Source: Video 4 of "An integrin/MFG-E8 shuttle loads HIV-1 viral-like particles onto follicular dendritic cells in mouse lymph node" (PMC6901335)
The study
The authors inject fluorescent, non-replicating HIV-1 VLPs into mice and image them in lymph nodes. They also use cell cultures to test the role of MFG-E8, a secreted bridging protein with a phosphatidylserine-binding domain and an integrin-binding motif.

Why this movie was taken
The VLPs are made in HEK293T cells, which are routinely grown in serum-containing medium, a potential MFG-E8 source. Here live HEK293T cells, transfected 24 hr earlier with the NL4.3-GFP plasmid (Gag-eGFP), are filmed by confocal microscopy. Green: NL4.3-GFP. Red: MFG-E8 antibody added to the culture. Overlap of green and red appears yellow. Grey: DIC image of the cells. The opening layout has two panels, left a z-section near the top of the cell, right one through its middle; the end of the video shows fluorescence only, in one panel. Scale bar 5 µm; clock hour:minute:second, 0:00:00 in the first frame and 0:09:30 in the last. It is not stated whether the clock restarts between parts.

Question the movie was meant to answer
Is MFG-E8 antibody signal detectable in the producer culture, and where does it lie relative to the NL4.3-GFP signal over time?

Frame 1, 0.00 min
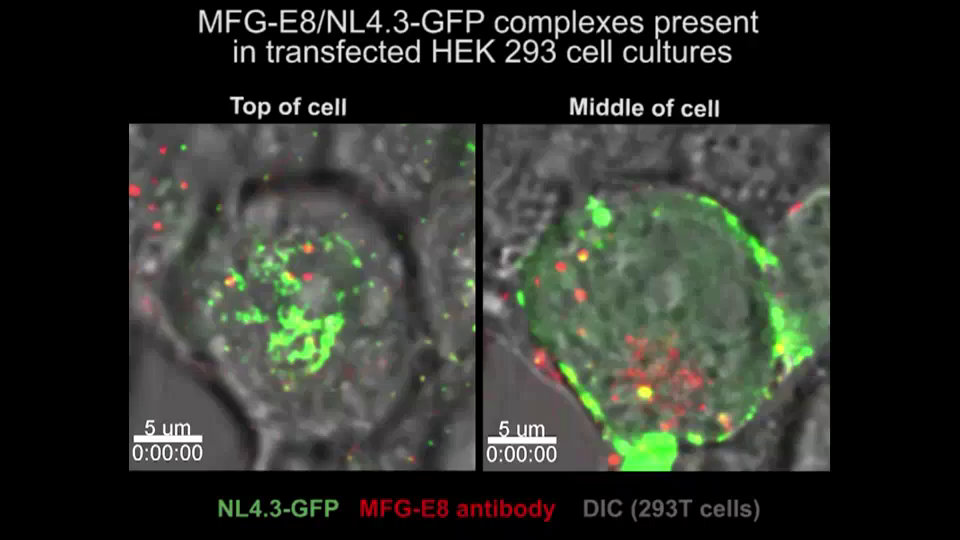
This transfected HEK293T cell is already well into making virus-like particles. Gag-eGFP is translated in the cytosol, and Gag is known to anchor to the inner plasma membrane, multimerise there and bud off wrapped in host membrane. If that envelope exposes phosphatidylserine, MFG-E8 from serum or from the cell itself could coat it, and MFG-E8's integrin-binding motif could then tether the particle to a cell. The antibody in the medium asks whether MFG-E8 is present and whether it sits with Gag.

The mid-cell section shows both Gag pools: a dim haze through the cell body, and dense patches along the cortex with a large mass at one edge. The top section grazes clusters and a folded, ribbon-like accumulation, probably assembly sites and retained particles on the surface, though single buds cannot be resolved.

MFG-E8 signal is already detectable, but only partly with Gag. Some puncta at the cell edge and on the upper surface overlap; others carry MFG-E8 alone. A cluster of mostly Gag-poor MFG-E8 signal lies inside the cell outline, with one strongly double-positive spot. Because antibody should not cross an intact membrane, this cluster is probably endocytosed material, but whether it entered with MFG-E8, with particles or by nonspecific uptake is unresolved.

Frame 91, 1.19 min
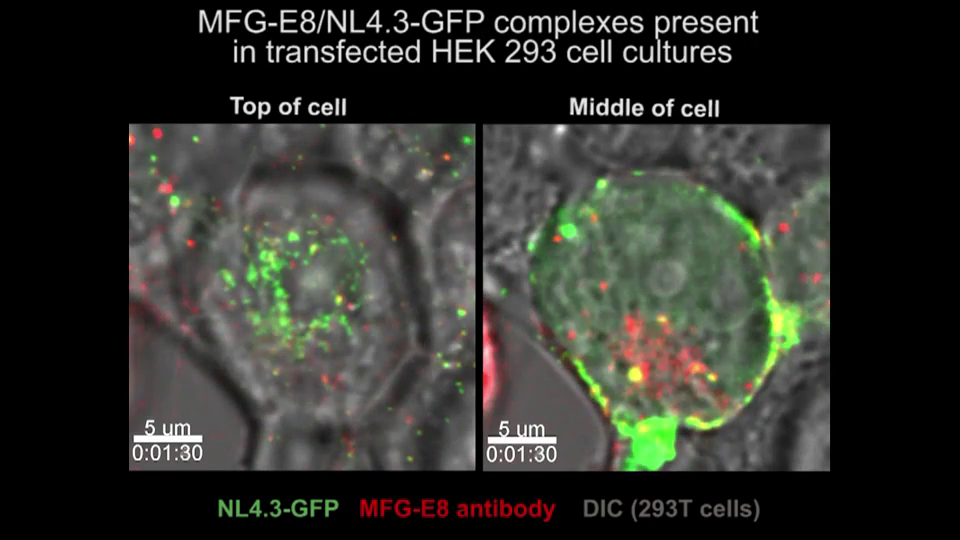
Over these 90 s on the clock, MFG-E8 signal spreads quickly along the Gag-rich cortex. In this section overlap was sparse there at the start; by 0:40 it dots the edge facing the neighbouring cell, and it now also lines the lower margin. Double-positive area at the contact rises about fivefold by 1:20. In HeLa cells a single particle takes 8–9 min to assemble (PMC2766258), so antibody or MFG-E8 reaching Gag structures already there explains this better than new budding, though a small focal shift could contribute.

Inside, the MFG-E8 cluster also brightens, its bright area roughly doubling, but stays compact beside the nucleus, recognisable by its nucleoli, and keeps its double-positive spot. A few more Gag-positive points appear within it. That position suits pericentriolar endosomes and favours uptake, possibly including particles. Near the opposite cortex a round, MFG-E8-poor Gag body about 1 µm across comes and goes from the section.

On the upper surface, the Gag ribbon gives way between 0:20 and 1:10 to scattered puncta around a clearer centre. Membrane rearrangement could do this, but so could the section cutting lower through the cell's dome, so it is not clear evidence of particle release.

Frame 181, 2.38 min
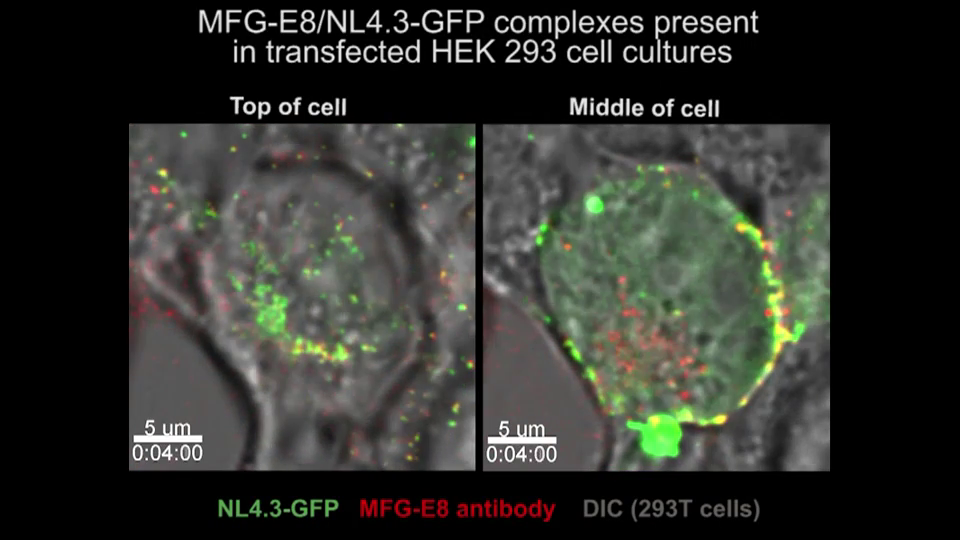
Over these 150 s on the clock, Gag-only stretches of the cell surface shrink while the internal MFG-E8 cluster fades. The share of Gag-bright contact cortex that carries MFG-E8 rises from about a third to a half, but the double-positive area changes little, so the fast phase of accumulation is already over. By 4:00 that cortex is a beaded row of double-positive patches, as expected if MFG-E8 coats budding or retained particles. The large Gag mass stays almost free of MFG-E8, perhaps because the antibody cannot reach Gag packed inside it, so Gag alone does not predict the antibody signal.

From about 2:50 the internal cluster breaks into smaller, dimmer puncta. Bleaching alone is unlikely, since cortical signal persists; vesicle dispersal or a focal shift could explain it. The double-positive spot moves about 2.5 µm to the nearby cortex between 1:30 and 3:40, then is gone at 4:00. This weakens its use as evidence for inward uptake: it may be a recycling endosome, but exocytosis is not visible.

On the upper surface, scattered Gag consolidates into a cluster and a double-positive arc, through lateral clustering or a changing section.

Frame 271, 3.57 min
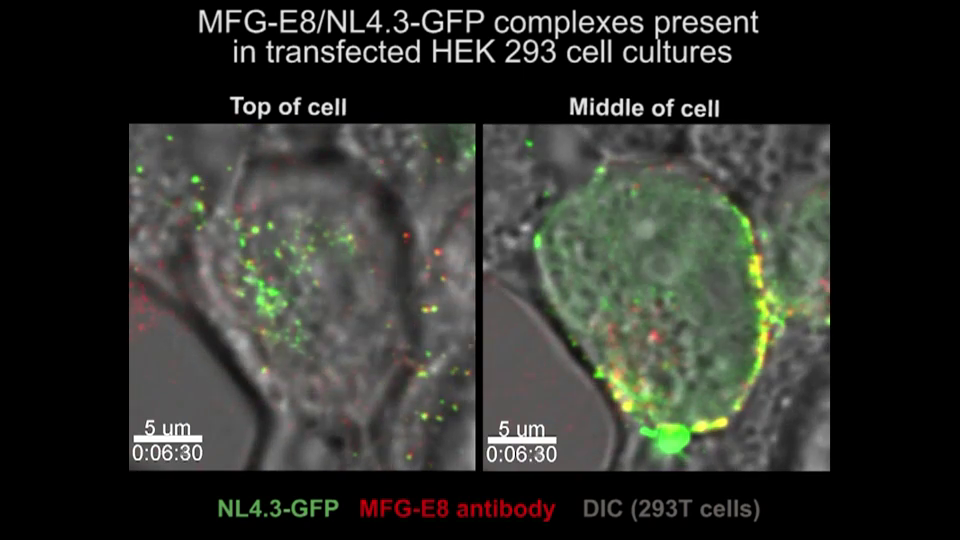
Double-positive material rearranges where this cell meets its neighbour, with at most a modest gain: about half of the Gag-bright cortex there carries MFG-E8 throughout. Between 4:30 and 5:40 the beaded cortical row spreads into a lattice of Gag and MFG-E8 signal reaching into the contact zone, and by 6:30 the lattice is smaller but the row is more continuous. Particles held between folded or interdigitating membranes would look like this. MFG-E8 bridging could help hold them there, but the movie doesn't test that.

From about 5:50 a second double-positive patch builds on the cortex beside the free space, partly just inside the outline. It could be surface particles on obliquely cut membrane or newly internalised ones. The perinuclear MFG-E8 cluster dims unevenly over the same interval, leaving one brighter, mostly Gag-poor spot, but no transfer between the two is visible.

The large Gag mass shrinks in section yet stays MFG-E8-poor, except for a double-positive strip on its cell-facing side that is probably the producer's own cortex. On the upper surface the double-positive arc fades while Gag disperses and regroups. The cell outline changes too, so a shifting section may contribute to both.

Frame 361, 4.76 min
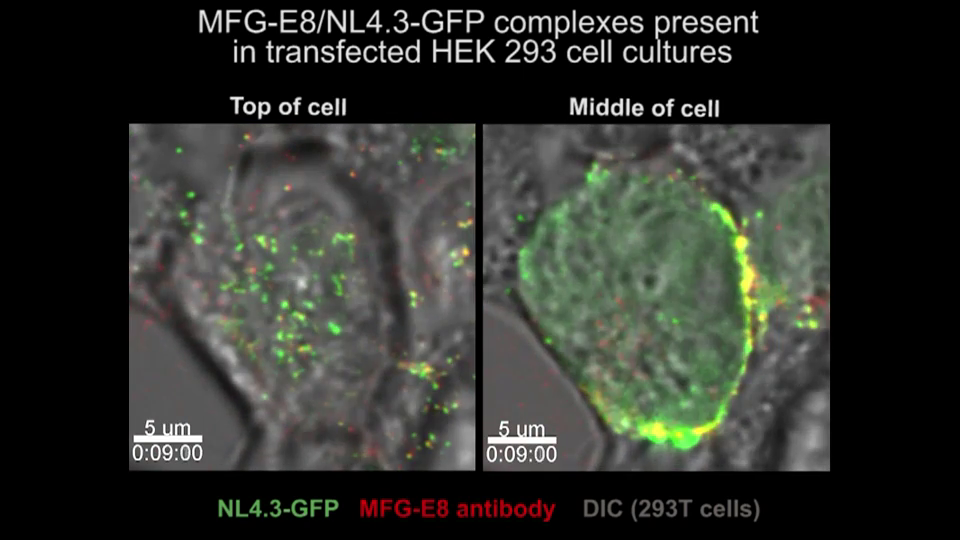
Double-positive material now lines most of the cortex facing the neighbour and the lower margin. The beaded row fuses into a nearly continuous band by 8:40, but its total area dips after 6:30 and only recovers by 9:00. Coated patches are therefore joining up rather than clearly increasing. Double-positive puncta also persist across the contact, but transfer to the neighbour isn't resolved.

The large Gag mass flattens against the cell and by about 8:00 shows two lobes. The double-positive strip on its cell-facing side, already present before this interval, becomes more extensive, while its outer part stays MFG-E8-poor. The strip is probably cortex passing over the mass, so it need not mean that antibody reached the mass itself.

Inside, the MFG-E8 cluster fades to faint specks. A round, MFG-E8-poor Gag body about 1 µm across abuts the contact cortex at 7:30 and has left that spot at 7:40; at 8:10 one of similar size lies about 4 µm away, deeper in the cell. It could be a Gag-containing vesicle moving inward, but a smaller Gag point was already in that deeper region at 7:40, so more than one object is present. Two spots remain at 8:40 and almost nothing at 9:00.

On the upper surface, Gag disperses into puncta with little MFG-E8. Because that surface faces the medium, poor antibody access is a less likely reason; many may be assembly sites still beneath the membrane.

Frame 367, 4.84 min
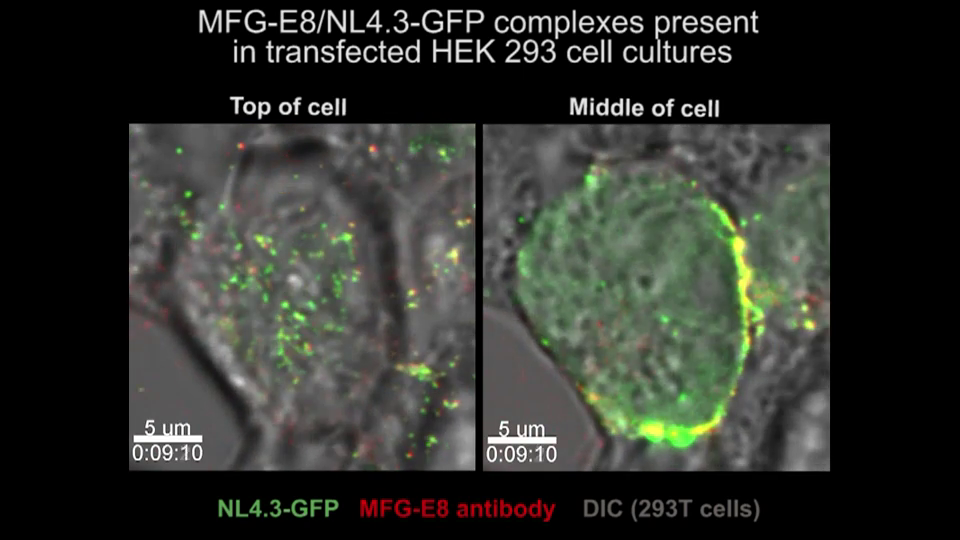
This is a single 10 s step on the clock, and the overall arrangement holds: double-positive material still lines the cortex facing the neighbour and the lower margin, and the large Gag mass keeps an MFG-E8-poor outer part. That persistence suggests MFG-E8 signal stays with Gag at the surface rather than touching it briefly.

The contact zone is still mobile. Just outside the cortical band, separate double-positive puncta are replaced by a small Gag-rich loop with partial MFG-E8 signal, and a fainter Gag hook appears just inside the band higher up. Both would fit particles or Gag following a membrane fold or ruffle, though neither membrane is resolved.

Inside, a few small Gag points, with little MFG-E8, are sharper near the nucleus and the lower cortex, while the remaining MFG-E8 specks stay faint. They could be Gag-containing vesicles entering the section; one step cannot give their direction. On the upper surface, Gag puncta shift only locally and remain mostly MFG-E8-poor.

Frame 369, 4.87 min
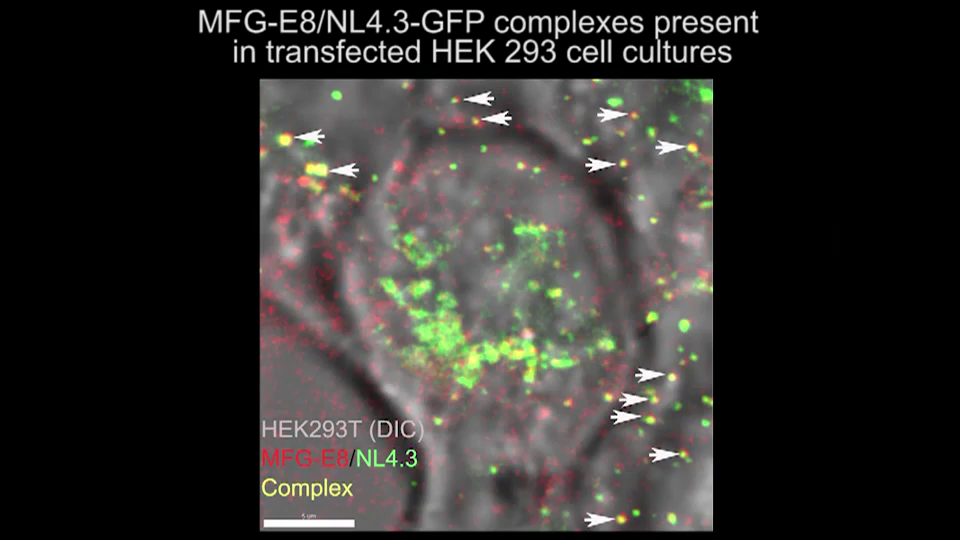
The movie cuts back here to the upper section of the same cell: the Gag and MFG-E8 patterns match the clocked upper section at 3:10, now enlarged, so nothing in this view follows from the last frame. The useful biology is away from the producer's cortex: discrete Gag puncta lie beyond its outline, and the arrowed ones carry MFG-E8 signal. Most are about half a micron across, compatible with blurred single particles or small aggregates. They may be released VLPs coated with MFG-E8, but many overlie neighbouring cells, so they could be attached to those cells or made by them. In the clocked upper section such puncta became more numerous, from about 10 at the start to nearly 30 by 9:10, which fits release and capture, though focus could contribute.

Other puncta outside the cell show little MFG-E8, so coating or antibody binding is uneven. Faint MFG-E8 specks also cover the cells and free space, suggesting background, though the arrowed puncta are brighter and more compact.

Over the cell, Gag forms a broken, curved belt with partial overlap. This state preceded the mostly MFG-E8-poor puncta seen later on that surface, so overlap there was lost or moved out of section.

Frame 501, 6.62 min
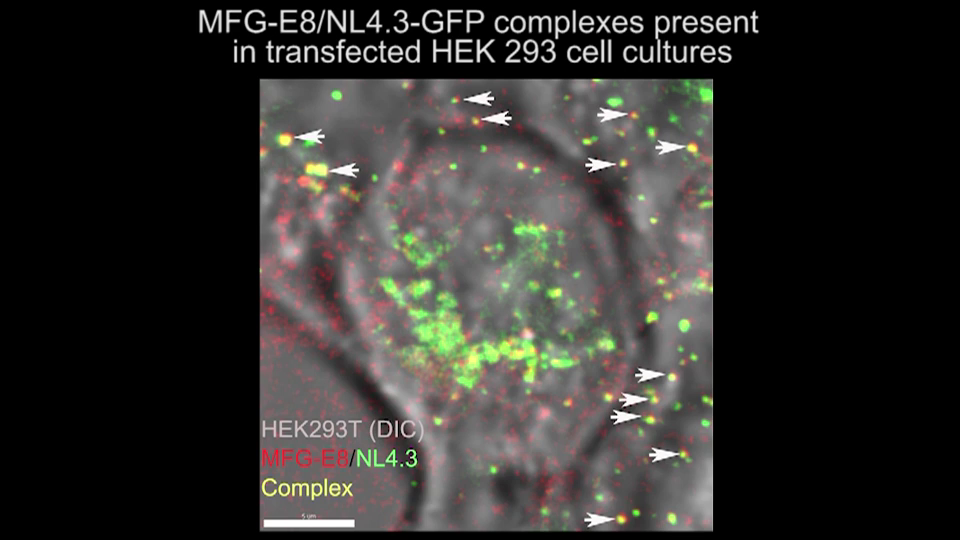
The system shows no visible change here: every Gag and MFG-E8 punctum, and even the cell outline, keeps the same place and brightness, because one time point is held on screen. The stillness of the arrowed particles therefore can't be taken as evidence that they are tethered to cells. The clocked upper section does bear on that. Of the Gag puncta outside the producer, nearly 60% still had a Gag punctum within 0.4 µm 10 s later, against about 4% expected by chance, and 20–25% did after a minute. Freely diffusing particles would not do this, so many are probably held on cell surfaces or inside neighbours. MFG-E8-positive and MFG-E8-poor puncta persisted about equally over 10–30 s, so MFG-E8 is not obviously what holds them.

Within this single moment, the producer's Gag belt is unevenly coated. The thinner, beaded stretch carries more MFG-E8 signal than the thick mass beside it, which stays mostly MFG-E8-poor. That repeats the pattern of the earlier large Gag mass, and would fit either limited antibody access to packed Gag or Gag not yet exposed outside the membrane.

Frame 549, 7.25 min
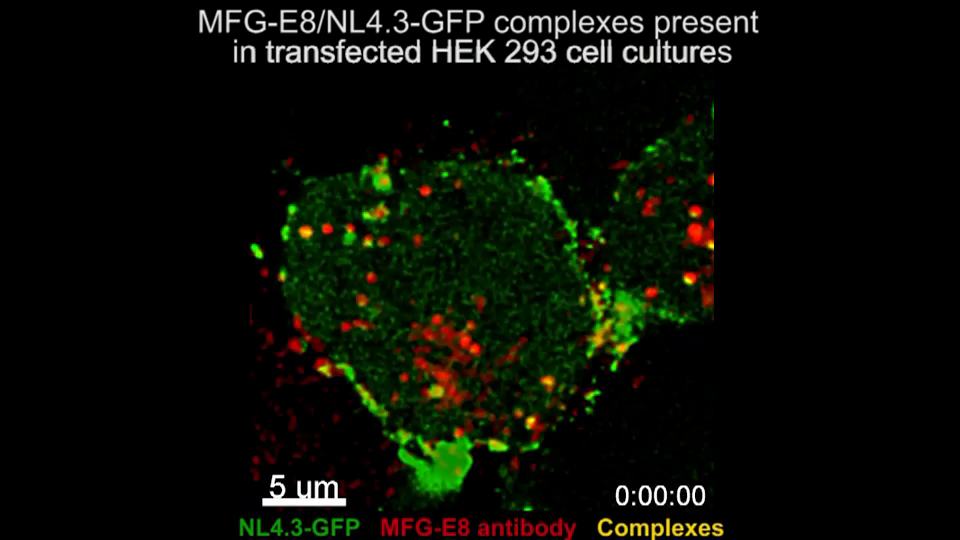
The clock is back at 0:00:00, and this is the same recording shown again: the producer's large cortical Gag mass, its perinuclear MFG-E8 cluster and double-positive spot match the opening mid-cell section. Finer details differ, so the plane is probably a neighbouring one. It is not a new event or an independent repeat.

Without DIC, the starting state is clearer. MFG-E8 signal inside the cell comprises a perinuclear cluster with a tubular-vesicular look and separate round puncta nearer the edge, a few carrying Gag. That fits endosomes at different depths, though uptake before filming is inferred. The neighbour also has a dim Gag haze and bright internal MFG-E8 puncta, so it probably expresses Gag too, and Gag at their contact could come from either cell. Fine MFG-E8 specks dot the cell-free space but are almost absent over the adjoining Gag-negative cells, as expected for antibody in the medium that intact cells exclude.

At the contact, MFG-E8 already overlaps Gag strongly at its lower end, while the cortex above is mostly Gag alone. The beaded row seen in the DIC section therefore probably extends coating already present nearby.

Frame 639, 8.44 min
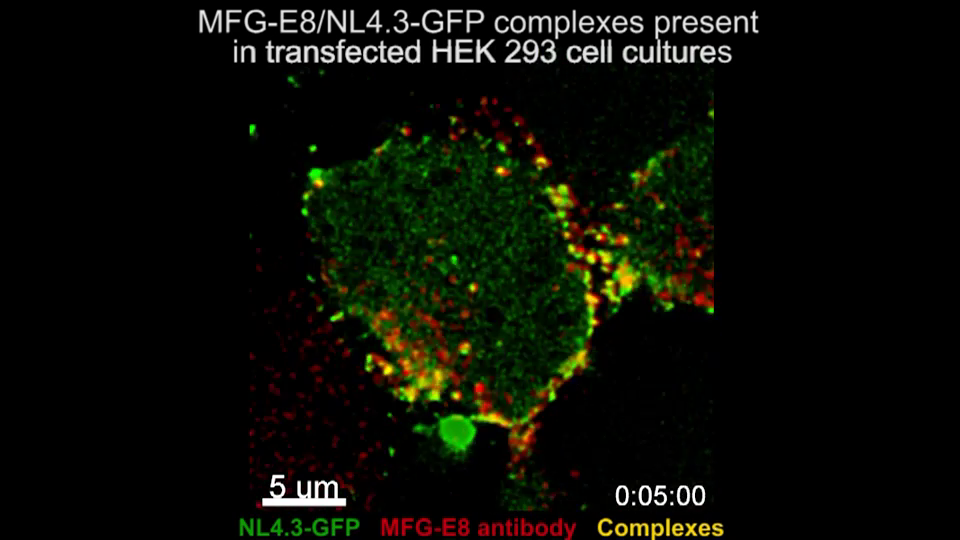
The producer cell accumulates MFG-E8 signal along cortex that began mostly Gag alone. The free margin running down from the contact fills in first: overlap covers about 40% of it at 0:00, over 80% by 2:00, and mostly persists to 5:00. Double-positive area at the contact more than triples by 2:30, spreads along the neighbour's own edge, then levels off. This fits antibody reaching coat already there, or progressive coating, on budding or retained particles. Below, a short protrusion carrying both signals is clear from about 3:20, perhaps a retraction fibre.

Inside, the perinuclear MFG-E8 cluster stays strong until 2:30, then breaks into finer, dimmer puncta and ends closer to a double-positive cortical patch. The neighbour's large internal puncta shrink and dim between 2:00 and 3:00, as the producer's cluster begins to fade, so a shared cause such as focal drift or bleaching of internal signal deserves more weight; export to the cortex isn't shown.

The large Gag mass narrows from about 3 to 2 µm and becomes a smooth, rounded body set off from most of the cell margin. The DIC section at 5:00 still showed it larger, with short arms, so part of this is the plane leaving it. A Gag-filled bleb or cell fragment now seems likelier than packed particles: an intact membrane would keep antibody from its contents.

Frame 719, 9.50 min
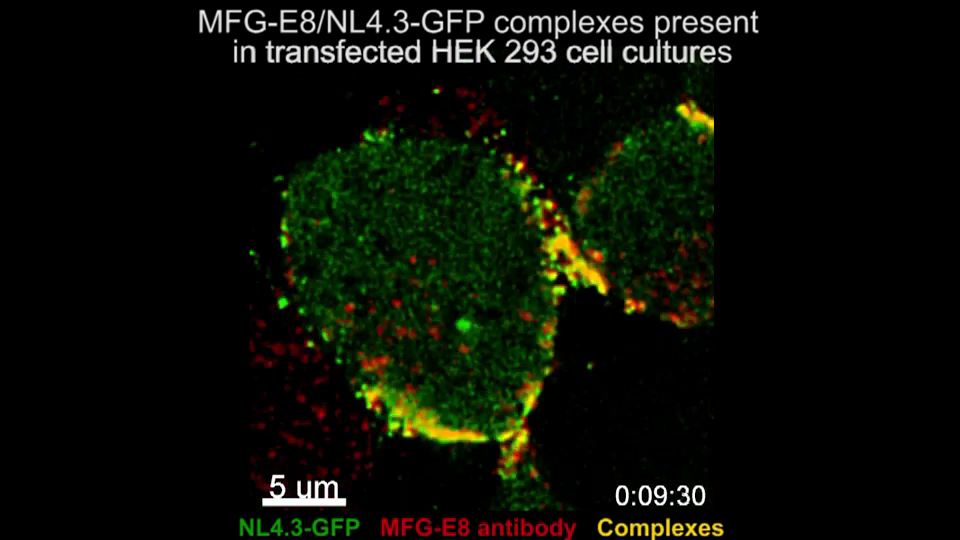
The producer concentrates its double-positive material at two surface sites. On the lower margin the scattered patch grows from about 5 to 8 µm² by 6:30 and compacts into a nearly continuous band by 8:00. At the contact, double-positive area does not grow; the loose lattice condenses into a plaque that lies largely along the neighbour's edge and joins the two cells, while the free margin between the sites becomes patchier. From about 7:00 the neighbour shows a second double-positive plaque on its far margin, so this clustering is not special to the contact. Lateral clustering or cell rounding could gather coated particles this way; the plaque may help hold the cells together, but adhesion isn't tested.

The rounded Gag body shrinks from 5:00 and is gone from this plane by 8:00, but the DIC section still showed it at 9:10, so it left the section, not the cell.

A Gag-bright, MFG-E8-poor body, almost 1 µm wide, lies near the contact from about 7:00 to 7:50, then moves about 3.5 µm inward by 8:10, where the DIC section showed one too. Afterwards it wanders within about 2 µm, dropping in and out of the section. If it is one object, its inward speed of about 0.2 µm/s would suit motor transport of an endosome or internalised aggregate.

MFG-E8 is thus detectable and increasingly with surface Gag, but overlap doesn't prove binding or reveal its source.

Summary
The transfected HEK293T cell makes Gag-eGFP, which collects at the plasma membrane, where VLPs are known to bud. MFG-E8 could coat particles by binding phosphatidylserine, which HIV-1 exposes on its envelope (PMC6805584).

At clock 0:00:00, cortical Gag is mostly alone, with overlap at some puncta and at the neighbour contact. MFG-E8 signal also fills a perinuclear cluster, probably endosomal. Overlap then rises fast: double-positive area at the contact grows about fivefold in the first 80 s, and about half of the Gag-bright contact cortex carries MFG-E8 by 4:00. After that the contact mainly rearranges into a continuous row, while the lower margin gains its patch later, mostly between 5:00 and 6:30. The internal cluster brightens at first, then fades from about 2:50; dispersal, bleaching or focal drift could explain this. Upper-surface Gag disperses and ends mostly MFG-E8-poor.

The held view with arrows is the upper section at 3:10, with double-positive puncta beyond the cell. The fluorescence-only part is the same recording replayed, probably in a neighbouring plane, so it is not an independent repeat. It ends at 9:30 with double-positive material concentrated in a contact plaque, a lower band and a plaque on the neighbour's far margin.

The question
Partly answered. MFG-E8 antibody signal is detectable from 0:00:00, inside cells, at their surfaces and outside them. Its overlap with Gag is initially patchy, increases at the cortex over roughly the first 4 min, then levels off at the contact; the mid-cell frames at 0:00:00, 1:30 and 4:00 and the fluorescence-only frames at 0:00:00, 2:30 and 9:30 show this best. Double-positive puncta beyond the outline suggest coated particles away from the producer, though neighbours, at least one of which probably expresses Gag, could have made some.

Overlap at this resolution does not prove binding or show that every spot is a VLP. Faint signal in cell-free space is probably antibody in the medium, no control antibody is shown, and focus may shift: internal MFG-E8 starts fading in both cells at about the same time. The fast early rise is quicker than known particle assembly, 8–9 min (PMC2766258), so it may be antibody labelling of structures already present. The movie cannot tell that from new coating, or serum MFG-E8 from the cell's own.

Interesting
1. Double-positive material at the cell contact stops increasing after the first minutes but condenses into a plaque, much of it on the neighbour's edge, and joins the cells at 9:30. Coated particles might be trapped there or act as adhesive bridges. Condensation: fairly sure; adhesion: low confidence, since the neighbour has a similar plaque on its far margin. Test with an integrin-binding-deficient MFG-E8 or integrin blockade, measuring particle retention and cell separation.

2. Many Gag puncta outside the producer stay put: nearly 60% still have a punctum within 0.4 µm after 10 s, against about 4% by chance, whether or not they carry MFG-E8 signal. They are probably held on or in cells by something other than MFG-E8 alone. Persistence: fairly sure; cause unknown. Test by filming faster with and without MFG-E8 or phosphatidylserine masking.

3. The large Gag mass stays largely MFG-E8-poor while nearby cortex becomes double-positive. It could be an intact bleb or fragment excluding antibody, or packed particles. The contrast is clear; its identity is uncertain. Test with a membrane dye, antibody after permeabilisation, and correlative electron microscopy.

4. A Gag-bright, MFG-E8-poor body beside the contact moves about 3.5 µm inward between 7:50 and 8:10, then wanders. It might be an endosome or internalised aggregate. One moving object is moderately likely; uptake is a guess, and other Gag points are nearby. Test with faster 3D imaging, endosome markers and dynamin inhibition, mixing differently tagged producers to identify the source cell.

